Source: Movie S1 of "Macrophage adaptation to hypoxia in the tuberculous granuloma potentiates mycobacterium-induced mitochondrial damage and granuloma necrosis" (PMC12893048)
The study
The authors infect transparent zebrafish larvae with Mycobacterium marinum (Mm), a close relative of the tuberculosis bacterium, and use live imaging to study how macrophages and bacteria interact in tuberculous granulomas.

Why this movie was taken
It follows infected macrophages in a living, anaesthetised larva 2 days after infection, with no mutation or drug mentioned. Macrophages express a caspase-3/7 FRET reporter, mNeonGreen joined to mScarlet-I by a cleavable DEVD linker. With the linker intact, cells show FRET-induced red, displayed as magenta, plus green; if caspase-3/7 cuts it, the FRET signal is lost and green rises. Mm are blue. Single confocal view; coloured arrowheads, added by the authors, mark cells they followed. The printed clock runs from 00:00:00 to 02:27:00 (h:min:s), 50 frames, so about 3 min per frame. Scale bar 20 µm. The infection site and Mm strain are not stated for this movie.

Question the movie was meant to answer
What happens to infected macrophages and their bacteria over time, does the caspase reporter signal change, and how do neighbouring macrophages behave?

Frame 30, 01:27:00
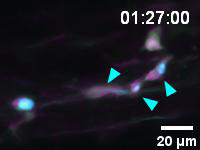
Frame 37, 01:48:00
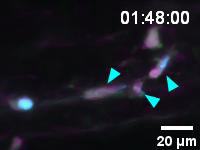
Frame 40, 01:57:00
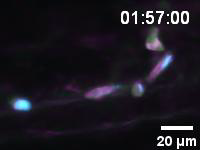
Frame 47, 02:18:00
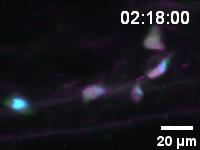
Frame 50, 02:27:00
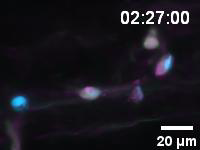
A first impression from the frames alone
The most loaded macrophage loses both reporter signals within one frame, without a lasting caspase-3/7 phase, and leaves a compact Mm clump. Seen: at 2:18 the cell has a reporter rim with mNeonGreen-rich patches. By 2:21 the rim and FRET signal are gone, and they stay gone at 2:27. Mm remain bright and together, and other macrophages keep their reporter. Established: DEVD cleavage alone should leave mNeonGreen in the cell, while membrane rupture lets cytosolic protein escape. Inference: lytic death, in the same field and within about two hours of a caspase-positive death. The Mm do not scatter, so lysis here may leave an aggregate for the next phagocyte rather than dispersed bacteria. Brief terminal caspase activity between frames, or a host leaving its bacteria, is not excluded.

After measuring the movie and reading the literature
Heavily infected macrophage suddenly vanishes, leaving its bacteria
In the last minutes of the movie one immune cell, the one holding the most tuberculosis-like bacteria, loses its whole fluorescent label between two frames while the bacterial clump stays in place, a kind of macrophage death that the paper itself defines, shows and counts.

What cannot be shown comes first. There is no membrane dye, z-stack, inhibitor or later footage, so the mode of death is untested and re-uptake of the bacteria is unseen. The claim rests on one cell.

That macrophage, alone at the left, carries two to three times the bacterial signal of the next most infected cell, and it loses its reporter abruptly. Between 2:18 and 2:21 raw red over it falls to about a third and stays there for the remaining three frames. The four other followed cells, three of them infected, never fall below 0.81 of the previous frame. Bacterial signal does not fall and stays in one clump. The clump edge and a neighbouring fibre remain sharp, and no displaced host appears beside it, so defocus, dimming and departure are poor explanations. Host rupture with loss of soluble reporter is the natural, but inferred, reading.

The claim that caspase-3/7 played no lasting part is weaker. The rim is greener in the three frames before loss, perhaps a short apoptotic phase. Yet the cell was equally green early in the movie and lived on, and a bystander turned greener for one frame without dying. At 3 min sampling I cannot separate simultaneous loss from brief apoptosis followed by secondary necrosis. Nothing supports a named pathway.

The source paper covers both possibilities. Its Methods define death as sudden mNeonGreen loss and non-apoptotic death as simultaneous loss of both colours. Fig 1G shows such a cell leaving a compact clump; Fig 1H counts 4 of 26 deaths in this class. The rapamycin row of Fig 2E shows the other route, green and then bare compact bacteria. Fig 4D and 4E put about 35% of 17 wild-type deaths in the caspase-negative and in the bursting class. The authors do not mention this particular cell; Fig 1L is cropped and ends before its death. It would be an exception to their statement that all eight apoptotic cells were engulfed intact only if it was apoptotic and in that set, which cannot be shown.

The other two movies lack this reporter. Outside the paper, load-dependent killing by M. tuberculosis aggregates, with loss of membrane integrity, persistence as a clump and uptake by the next macrophage, is described in vitro (PMC5319838). The event is real, but it is one more example of a death class already shown and plotted.

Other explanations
1. Apoptosis then quick rupture (subtype of the best explanation, about 45%). For: green rim in frames 45-47, disk FRET somewhat low, and the paper's rapamycin cell is green at 3 and 6 min and Mm-only at 9 min. Against: the same cell was as green in frames 2-7 without dying; much FRET remains at 47.
2. Caspase-3/7-independent lysis, for example pyroptosis (subtype, about 43%). For: both signals fall in one step, the paper's criterion for non-apoptotic death; 4 of 26 deaths in Fig 1H are in this class. Against: 3 min sampling can hide a brief phase; the green rim. Nothing identifies a pathway.
3. Host leaves or expels its bacteria (about 7%). For: motile macrophages pass close by. Against: no displaced host at frame 48; the process at 49-50 comes from the frame edge.
4. Focus, z or display artefact (about 5%). Against: sharp clump and fibre, other cells unchanged.

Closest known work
Nearest: PMC12893048 (source, opened): same reporter, host and bacterium, same simultaneous-loss death leaving compact Mm. What is left as new: only that one more, unannotated cell does it, and that it is the most loaded of the four infected cells followed. PMC5319838 (opened by passages): Mtb aggregates kill human macrophages with immediate loss of membrane integrity, death rising with load; Mtb grows as a clump in dead cells, which the next macrophage takes up; differs in being in vitro. This covers the load and aggregate ideas. PMC9596383 (opened by passages): time-lapse death of Mm-infected zebrafish macrophages; other markers, mTOR focus. PMC7181687 (opened by passages): pyroptosis of Mm-infected zebrafish macrophages by TUNEL and other assays; I saw no FRET time course. PMC7210277 (abstract only): ESX-1 membrane damage and pyroptosis in human cells. PMC4509513 and PMC4819607 (abstracts only): necrosis of granuloma macrophages or of unengulfed corpses in zebrafish.

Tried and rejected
Defocus or z drift, global dimming, duplicated or spliced frames, and host migration were tested and rejected. A green/FRET ratio test for a caspase phase was tried with the marked apoptotic cell as positive control (log2 0.26-0.42 in frames 1-4, 0.6-1.1 in frames 5-10, but 0.36 in frame 11) and a bystander as null (mean -0.16, sd 0.14, yet 0.27 in frame 49 alone without death). The target's rise before loss is inconclusive because an equal rise occurred in frames 2-7 without death. The control windows are rough: arrowheads and neighbours intrude, and Mm fits negative in frames 1-4. Other measurements against a simple reading: disk FRET drops to 0.63 at frame 2 and green steps down at frame 14 with no death, so this cell's reporter also varies for other reasons; BFP saturates and chroma compression blocks limit colour at the rim.

